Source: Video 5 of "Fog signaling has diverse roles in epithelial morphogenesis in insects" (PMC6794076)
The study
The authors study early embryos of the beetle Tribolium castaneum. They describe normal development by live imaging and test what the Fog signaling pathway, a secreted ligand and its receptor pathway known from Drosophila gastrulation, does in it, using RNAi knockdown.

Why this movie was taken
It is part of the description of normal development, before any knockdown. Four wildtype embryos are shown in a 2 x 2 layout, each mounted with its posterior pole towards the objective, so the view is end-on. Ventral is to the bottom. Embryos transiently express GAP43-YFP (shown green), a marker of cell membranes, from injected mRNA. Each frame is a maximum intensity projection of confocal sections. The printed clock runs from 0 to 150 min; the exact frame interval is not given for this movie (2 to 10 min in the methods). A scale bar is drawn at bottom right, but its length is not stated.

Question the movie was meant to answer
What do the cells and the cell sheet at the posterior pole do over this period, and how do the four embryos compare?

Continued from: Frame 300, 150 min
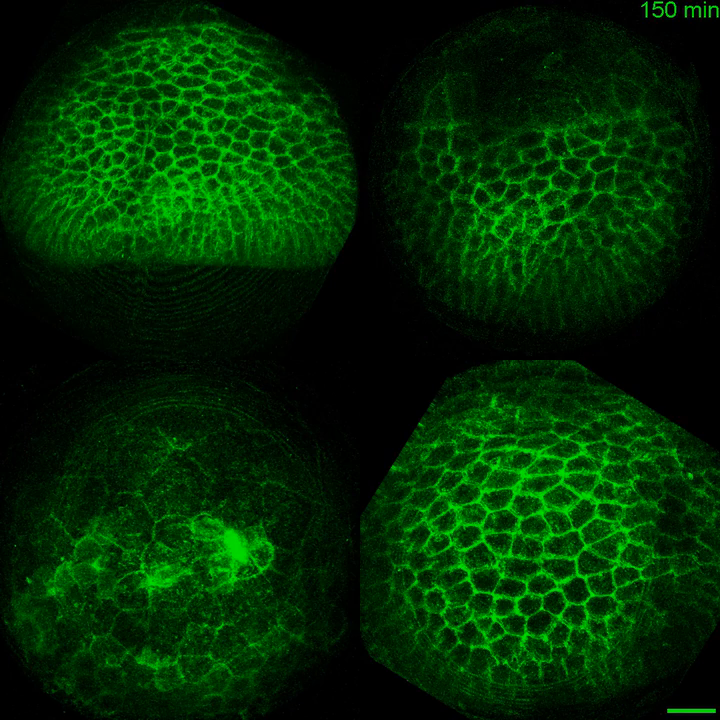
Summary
The posterior blastoderm is one epithelium in which the germ rudiment condenses, sinks and folds, and the serosa then spreads over it from the dorsal side. At 0 min all four sheets are convex and nearly uniform, though dorsal cells soon drift ventrally in the third. From about 36-54 min, cells ventral to the pole become small and crowded in the second and third embryos while dorsal cells broaden. Bending follows from about 54 min in the third and by 93 min in all. A midline section of the third embryo, published with the study, shows its ventral cells becoming tall and the sheet sinking as a pit. Ventral tissue is lost from view, leaving a smooth-edged hollow by 108 min in the second and third embryos and later in the others. Dorsal epithelium slides ventrally throughout, first turning in at a nearly stationary lip; the lip then rolls over the hollow, from about 114 min in the third. Large, thin-outlined serosal cells pass the third embryo's pole at about 131 min and enter the second's view by 147 min. Apical constriction, pulling by sinking tissue and serosal spreading are plausible drivers. Constriction and intercalation are reported in a subapical view of another wildtype pole, but none of this measures force.

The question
The movie answers this largely. Posterior cells change from a uniform sheet (0 min) to dorsal-broad, ventral-crowded populations (54 min). The sheet bends, forms a lip over a hollow (108 min), and moves ventrally around the pole (135-150 min). The embryos broadly share this order but differ in timing: the third leads, the second follows by about 23 min at the serosal border, and the fourth and first lag. By 150 min only the third is mostly covered by serosa. A line beside the first embryo's pole is a fixed crease, probably in the envelope, not a tissue groove. Shared order and coherent movement are clear. Pit depth is shown in section only for the third embryo; final fold closure and the forces remain unseen.

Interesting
1. A nearly straight border separates thin-outlined serosa from closer-packed cells and travels with them (third embryo from 126 min, second from 147 min). In other work a contractile actomyosin cable forms at this boundary (PMC7645651), so a cable is likely. I am confident of the border, not of the force it exerts here. Myosin imaging and laser cuts as it rounds the pole could test whether it pulls.

2. The lip and the sheet can move independently. The second embryo's lip barely moves from about 108 to 135 min while its dorsal cells slide roughly five cell diameters toward it, and the third's lip does much the same from about 75 to 114 min. Cells probably roll over a fixed rim first, and the rim advances later, so sinking and rolling may have different drivers. Confidence is moderate to high in the motion, moderate in the reading. Testing could compare lip and sheet speeds after fog RNAi and after zen1 RNAi, which removes serosal identity (PMC11274815).

3. Dorsal cells become wide across the axis as they approach or pass the pole (third embryo at 108-123 min, fourth at 147-150 min), in the third just before the serosal border arrives. They could be compressed along their path or stretched sideways. Confidence is low to moderate because curvature distorts shape; light-sheet surface reconstruction and laser recoil measurements could test this.

